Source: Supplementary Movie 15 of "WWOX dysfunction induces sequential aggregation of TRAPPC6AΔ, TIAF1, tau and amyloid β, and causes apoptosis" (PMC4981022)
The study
The authors express fluorescently tagged TRAPPC6AΔ (TPC6AΔ, a truncated isoform of a vesicle-trafficking protein) and WWOX or parts of it in cultured cells, and use time-lapse FRET microscopy to ask how the two proteins interact and how this relates to protein location, aggregation and cell fate.

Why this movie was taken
By the figure legend's numbering it belongs to a set of COS7 cells (monkey kidney fibroblasts) transiently overexpressing TPC6AΔ with the C-terminal SDR/D3 region of WWOX and treated with TGF-β1; the methods give 5 ng/ml. The main text numbers the movies differently, so this assignment is not certain. One panel, one yellow-green channel on black. The methods describe EYFP on TPC6AΔ and ECFP on the WWOX parts, but the file does not say whether this is the EYFP or the FRET channel. The printed clock (min:s) runs from 00:43 to 1170:43, 40 frames, about 30 min apart (19.5 h). Scale bar 0.02 mm.

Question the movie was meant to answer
During TGF-β1 treatment, what happens over time to the fluorescent signal and to the cells that carry it?

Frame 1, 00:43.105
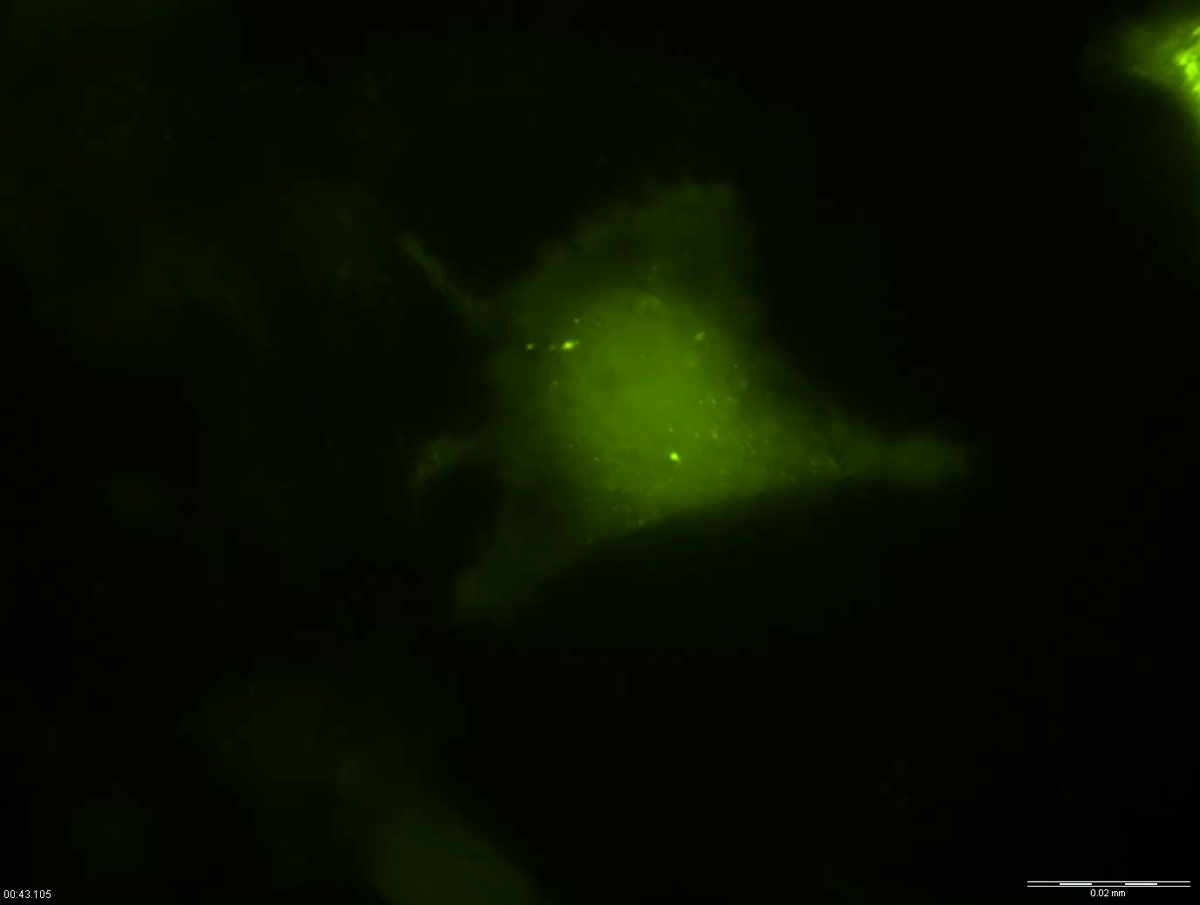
COS7 fibroblasts have been made to overexpress TPC6AΔ, probably with the C-terminal SDR/D3 part of WWOX, and are exposed to TGF-β1. Full-length TRAPPC6A belongs to the TRAPP complex, which helps tether transport vesicles in the ER-Golgi system. In other work TPC6AΔ aggregates readily, and TGF-β1 makes it part from WWOX and polymerise (PMC4414138). WWOX is a tumour suppressor with N-terminal WW domains, which bind partner proteins, and a C-terminal SDR domain. The experiment asks whether, under this stimulus, the tagged protein stays dispersed or aggregates, and whether its host cells survive. Companion recordings of the same field appear to show each tag alone, and this one looks like a mixture of both, so it is most likely the uncorrected FRET channel: brightness here depends on both tags as well as on their proximity.

At the start, the central cell looks viable and adherent: it is spread over more than 60 µm and holds several extensions. Most of its signal is diffuse and brightest over the cell centre. The companion channels place the ECFP partner strongly in the nucleus there, while EYFP-TPC6AΔ is mostly kept out of it. A minority of TPC6AΔ sits in small puncta around the nucleus, which could be vesicles or early aggregates. A neighbour at the field's edge carries much denser bright clusters, while a lower neighbour and a still fainter cell touching it are dim, as expected from uneven transient transfection.

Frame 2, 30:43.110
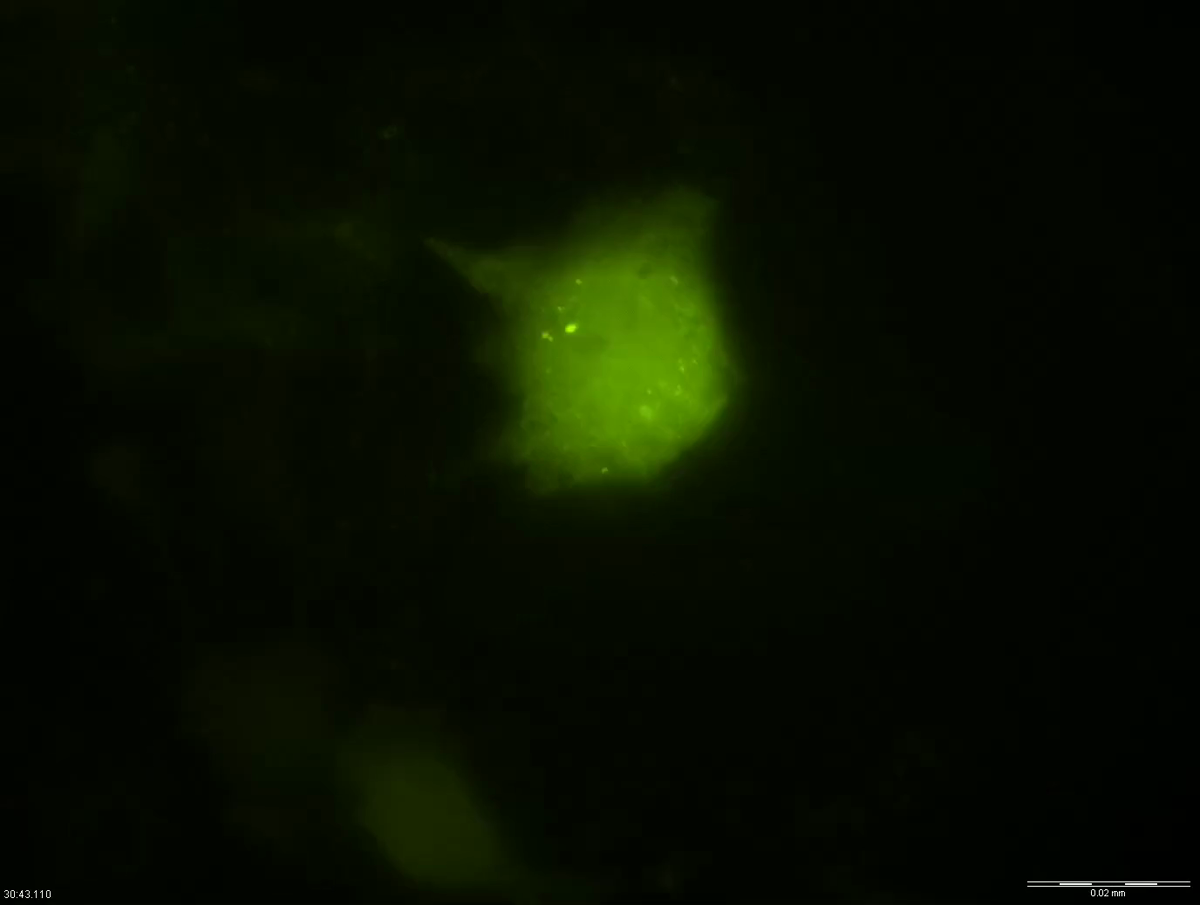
Within 30 minutes the central cell pulls in its margins: the long process on one side and the foot on the opposite lower side are gone, and the distance between its farthest tips falls from about 75 to 45 µm. This probably reflects actomyosin contraction with loss of adhesions. In other cells TGF-β can rapidly activate RhoA (PMC10821601), but light stress, cooling or early mitotic rounding would look similar. The cell still holds two upper processes and shows no obvious blebs, so nothing yet marks it as dying.

Its diffuse signal is stronger per area, but the summed signal changes by only about a tenth, so retraction has mainly packed the same protein into a thicker body; more TPC6AΔ or more FRET is not needed. Bright puncta persist without clearly increasing, giving no evidence of a burst of aggregation. Small dark patches may be vacuoles that exclude the protein.

A lower neighbour also becomes more compact, hinting at a shared cause, while the fainter cell touching it stays spread. The cluster-rich neighbour has left view, by retraction or detachment.

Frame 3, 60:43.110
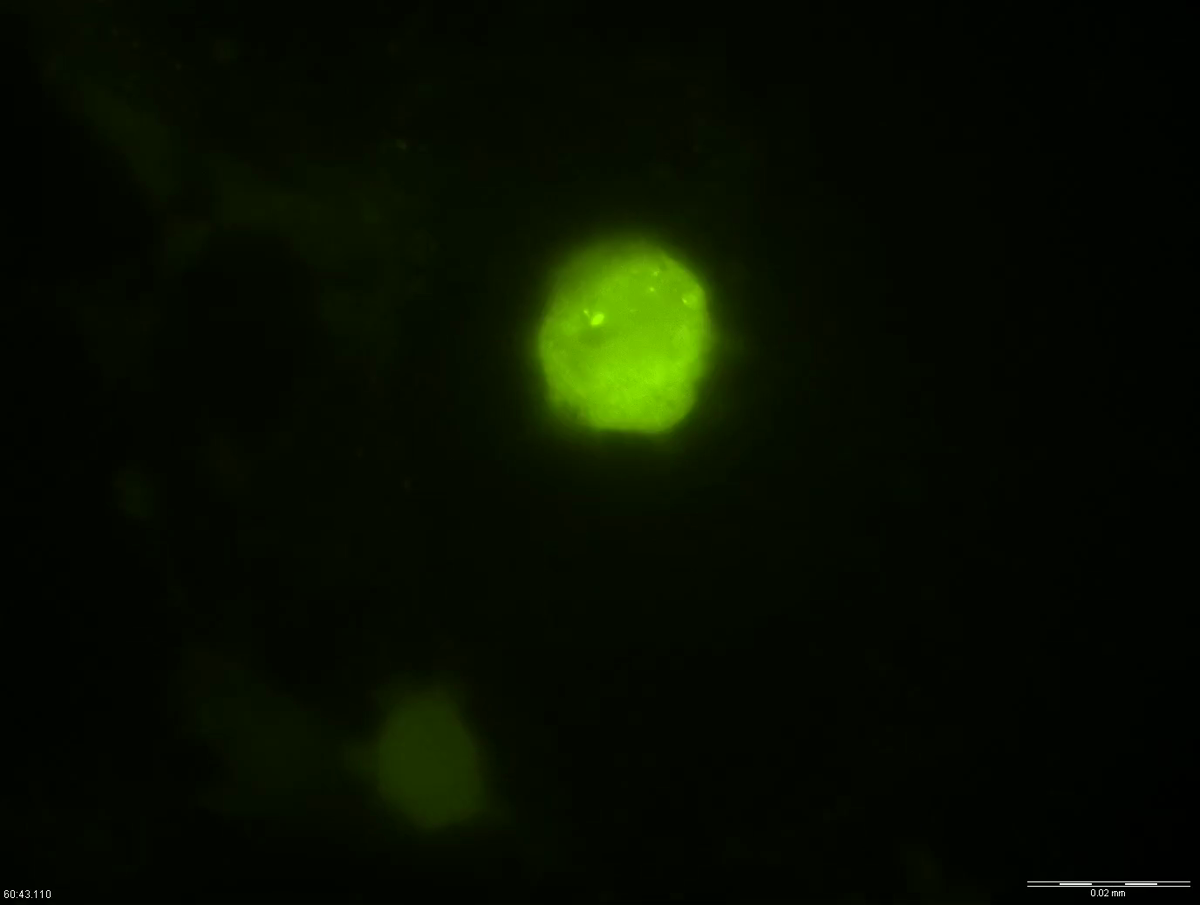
The central cell draws in its last visible extensions and rounds up: both upper processes are gone, and it is now a smooth body about 21 by 24 µm. Cortical actomyosin tension has probably overcome most of the remaining adhesions. The dimmer lower neighbour also rounds, to about 14 by 17 µm, while the still fainter cell touching its flank stays spread. Two cells doing this within the same hour makes mitotic rounding less likely, though not excluded, and favours a shared cause such as TGF-β1 signalling, overexpression stress or the imaging conditions.

The central cell keeps its diffuse protein, so its plasma membrane has not ruptured. It shows no clear blebs or fragments, so rounding alone does not establish apoptosis. It is brighter per area, but its summed signal has not risen, so the same protein has been packed into a thicker body.

Aggregation has not visibly advanced. The largest punctum persists beside the dark, vacuole-like patch, while fewer small puncta are visible, perhaps merged, out of focus or masked by the brighter cytoplasm.

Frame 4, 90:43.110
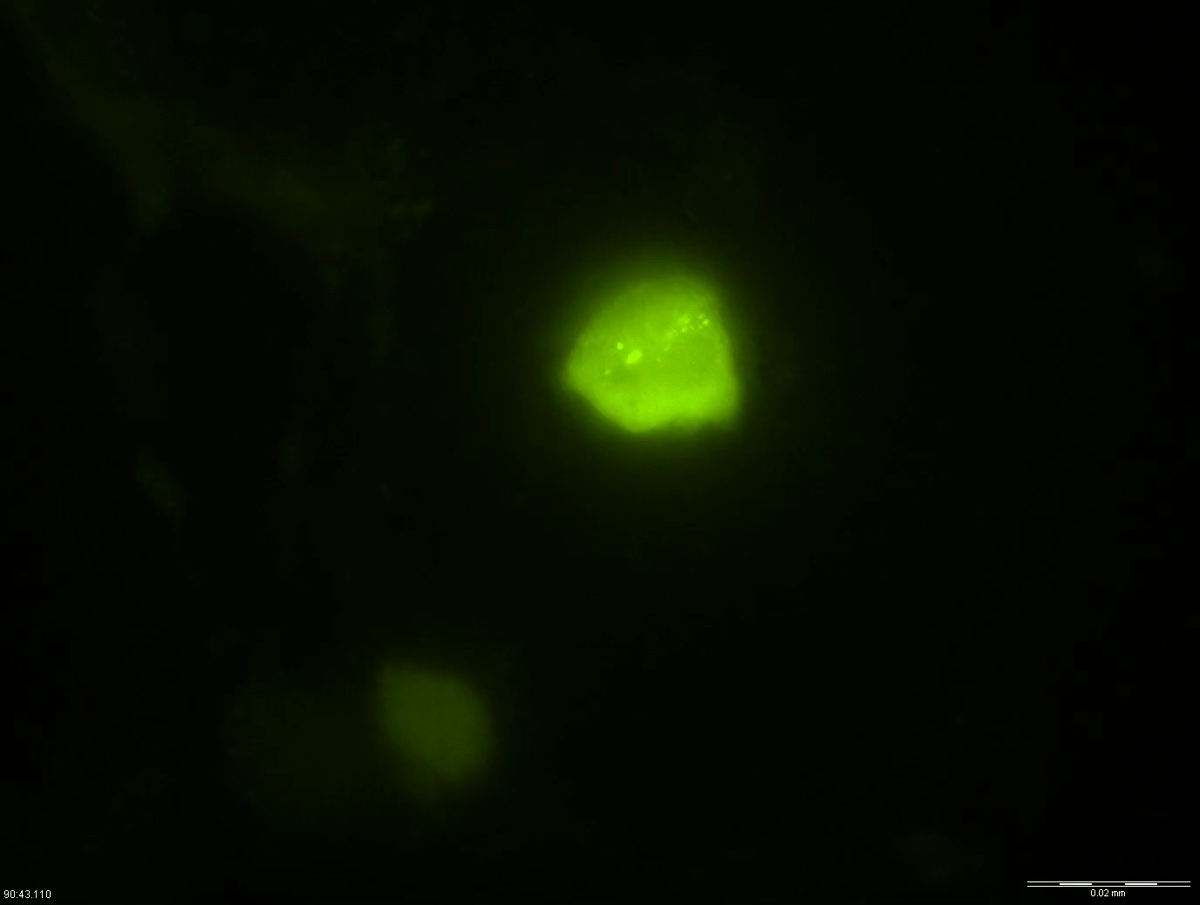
The central cell stays contracted but is still mechanically active: its round outline becomes angular, with a blunt point on one side and a corner at the lower opposite side, while it remains about 20 µm across. The corners probably mark places where the cortex pulls against remaining or new adhesions. Neither division nor a cleavage furrow is seen, and the lower neighbour also turns from rounded to pointed, which further weakens mitotic rounding as the explanation.

More small puncta are now resolved, in a row running toward the upper margin, while the largest persists with a distinct smaller companion. In the companion EYFP recording they lie beside the nucleus, in the cytoplasm. TPC6AΔ may be collecting on vesicles or in early aggregates, but a shift in focus or cell shape could equally bring existing puncta into view. Most signal remains diffuse and the cell is neither blebbing nor leaking, so there is still no clear sign of death.

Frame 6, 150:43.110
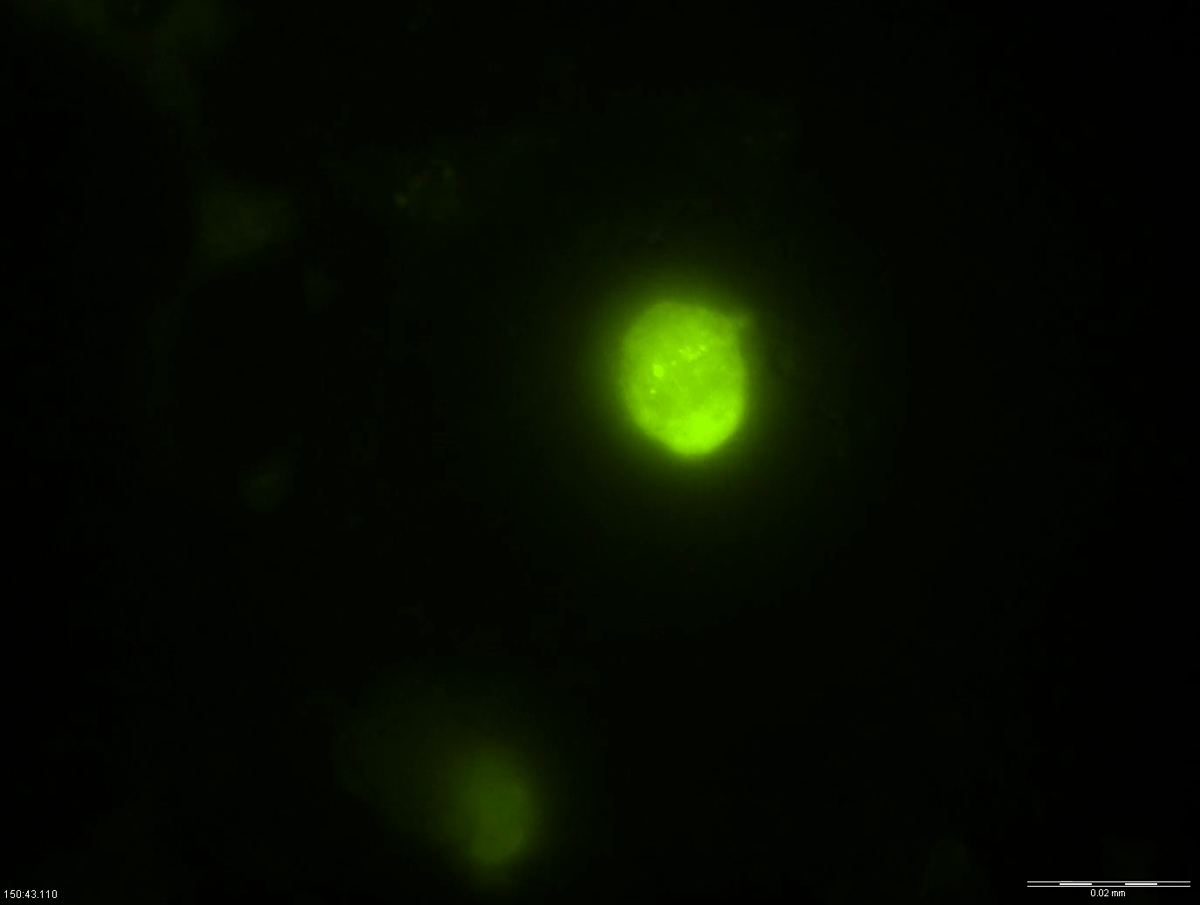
The central cell tightens further and gives up more of its attachments: its width falls in steps from about 21 to 16 µm while its length stays near 20 µm. The blunt point on one flank survives the first half hour, then is drawn in, leaving an oval with one short projection at the upper margin, perhaps a retraction remnant or a small bleb. Continued cortical contraction probably drives this, although water loss could contribute.

The signal is brightest at the lower pole. The companion EYFP recording shows why: the nucleus, which holds little TPC6AΔ, lies in the upper and middle part, so the lower pole is the main mass of TPC6AΔ-rich cytoplasm. The largest punctum neither grows nor disperses, and the row of small ones lies closer to it, as expected if contraction packs existing structures together rather than new aggregation.

The lower neighbour becomes irregular, then moves; it ends about 13 µm away and slightly blurred, without losing summed signal, so it has probably become loosely attached rather than damaged. The fainter cell stays pressed against its flank. Neither followed cell fragments or loses its diffuse signal, so death remains undemonstrated.

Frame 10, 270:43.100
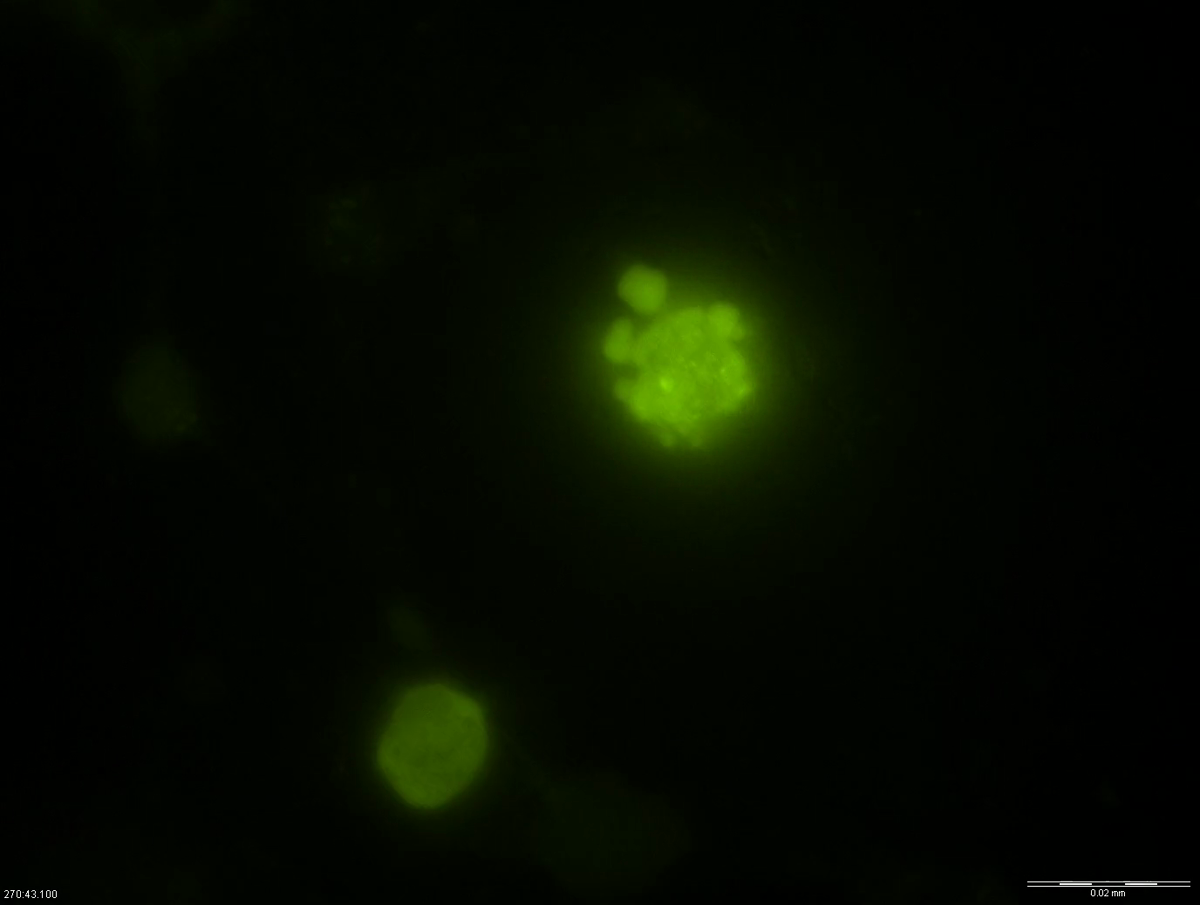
The central cell now begins to look as though it is dying: its surface breaks into blebs. It stays compact and nearly smooth until about 210 min, turns lumpy all round by 240 min, and by 270 min carries rounded lobes, the largest about 6 µm wide and joined narrowly, if at all, to the body. Cortical contraction probably raises internal pressure and pushes cytoplasm out where membrane separates from weakened cortex. In apoptosis, caspase-cleaved ROCK1 drives such blebbing (PMC8087448), but no caspase or nuclear marker is present here, and phototoxic or other injury could look similar.

The lobes hold diffuse tagged protein, so membrane still encloses them. The body dims, yet body and lobes together keep over nine-tenths of their signal between 240 and 270 min, so most of the dimming is protein spreading into blebs rather than leaking out. A few puncta persist without visible expansion, so blebbing did not follow a visible burst of aggregation.

The lower neighbour meanwhile becomes a smooth body about 13 by 16 µm without blebs, carries small dark, vacuole-like spots by 210 min, and gains about half as much signal again since 150 min. Since its area changes little, it is probably still accumulating tagged protein. The fainter cell is now on its other side, rounding up and standing clear of it except for a fine strand.

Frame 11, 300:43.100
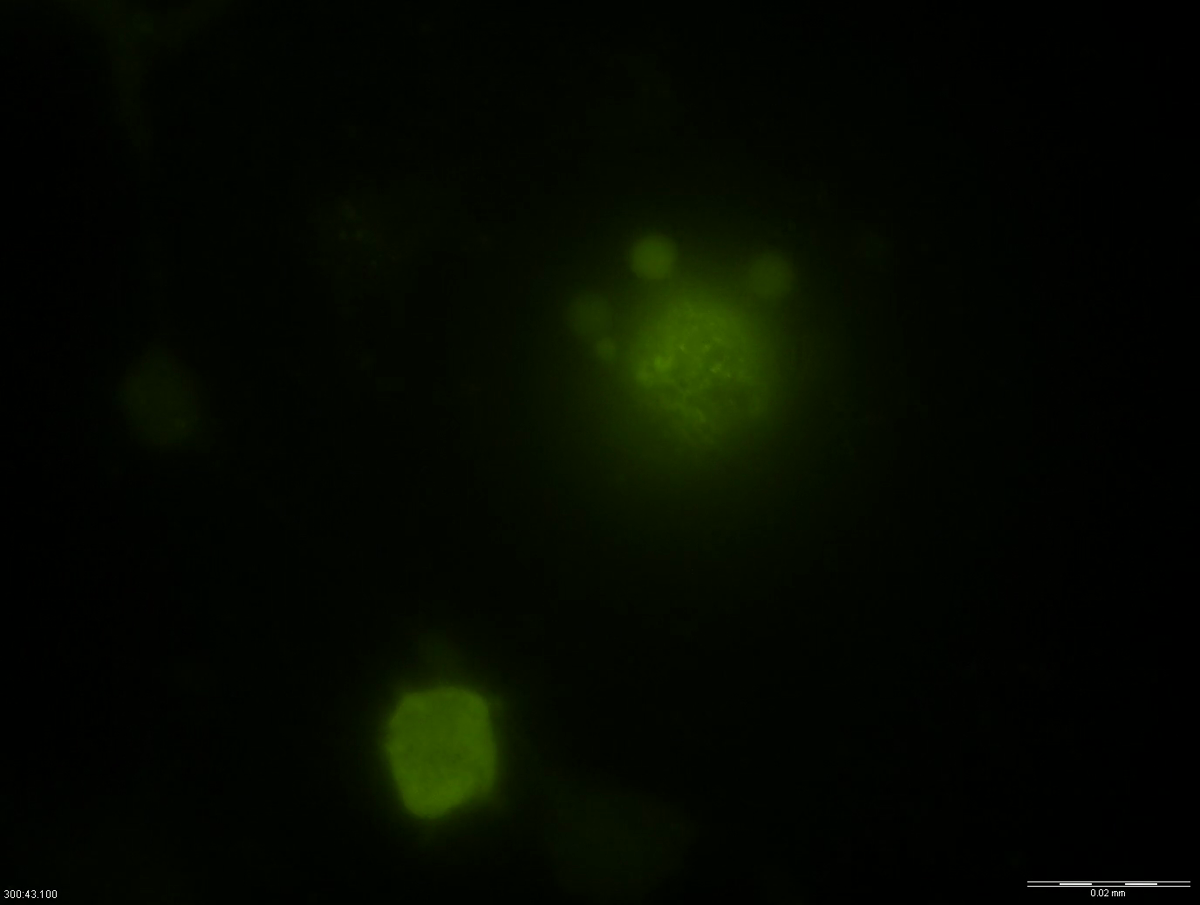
The central cell probably loses the integrity of its plasma membrane in this half hour, so its injury is now likely lethal. Its body loses about half of its brightness and the cell over two-fifths of its summed signal, while the lower neighbour brightens slightly, which argues against bleaching or weaker illumination. Focus shift cannot easily explain it, because fine puncta in the body are still resolved. Soluble tagged protein has probably leaked out; lost FRET is not enough, because the EYFP tag also dims sharply in its own companion channel. In the transmitted-light recording of this field the body turns at the same moment from a refractile, solid-looking cell into a flat granular ghost with thin-walled blisters, as expected after lysis.

What stays behind is a fine mesh with small puncta, probably protein held on internal membranes or in aggregates and unmasked as the haze clears, rather than new aggregation. The former largest punctum is no longer distinctly brighter. The body keeps its width of about 18 µm, and its dimmer lobes lie several micrometres farther out as separate spheres. This fits late apoptosis with secondary necrosis, or direct lysis.

The lower neighbour becomes more angular but keeps its protein and shows no blebs, so the two cells' fates have diverged for now.

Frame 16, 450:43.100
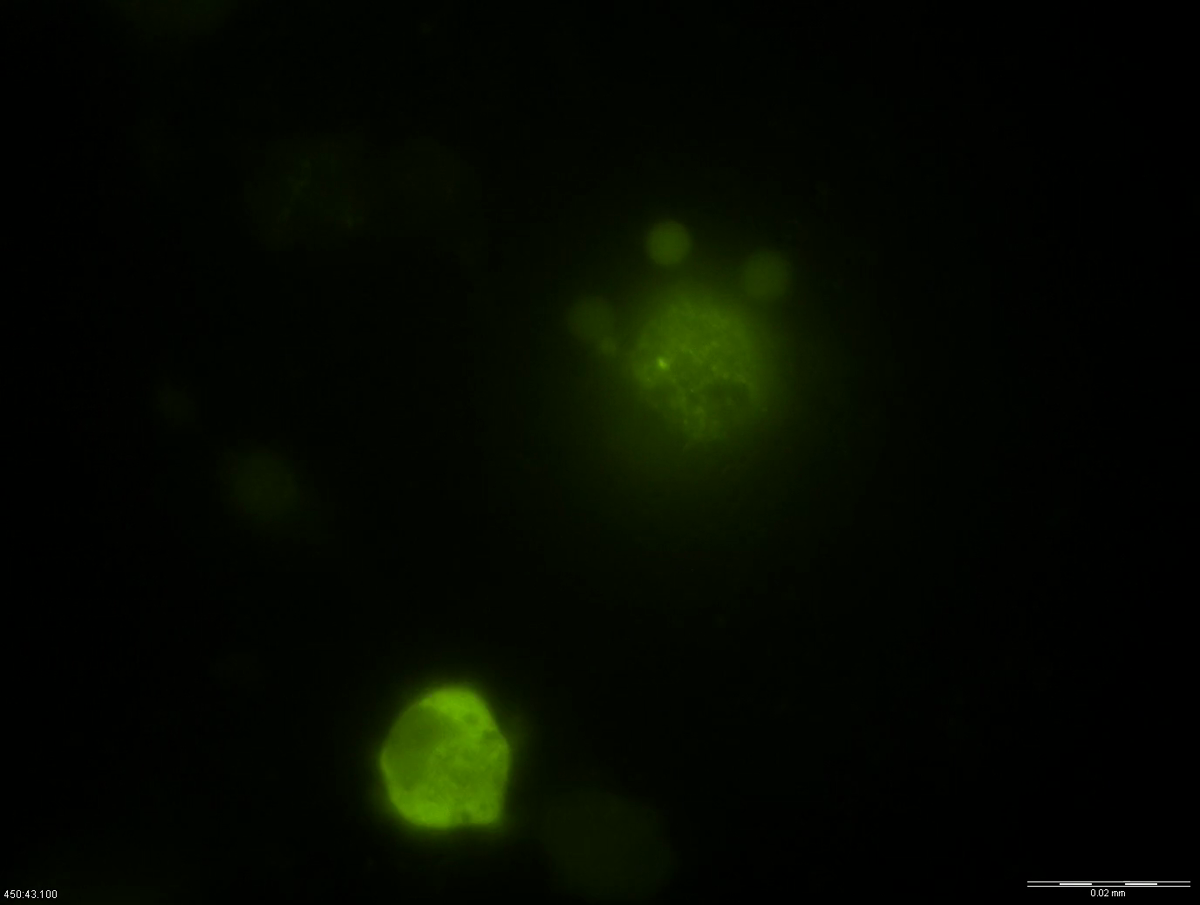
The two cells' fates stay separate: the central cell is now an inert remnant, while the lower neighbour is intact and mechanically active. The central body and its three largest lobes barely change in two and a half hours, so most leakage ended by about 300 min, and the remaining meshwork probably holds bound protein. One punctum stands out again at 330 and 450 min, so its earlier loss of prominence was probably focus, not dispersal.

The lower neighbour repeatedly reshapes its cortex: an indentation opens by 360 min, sits elsewhere on its upper margin at 390 min and is gone by 420 min. It still carries small dark vacuole-like spots. Its signal rises steadily, its summed brightness growing about 1.8-fold since 300 min while its outline enlarges to about 16 by 18 µm, so packing cannot be the reason; nor can brighter illumination, because the remnant does not brighten. EYFP-TPC6AΔ rises in parallel in its own companion channel, so the cell is most likely still synthesising or retaining more TPC6AΔ, and no rise in FRET is needed. A 7 by 9 µm dimmer oval is the nucleus, so TPC6AΔ is mostly cytoplasmic, without obvious large aggregates.

The faint cell beside it is now a rounded body close to its lower flank but separate from it.

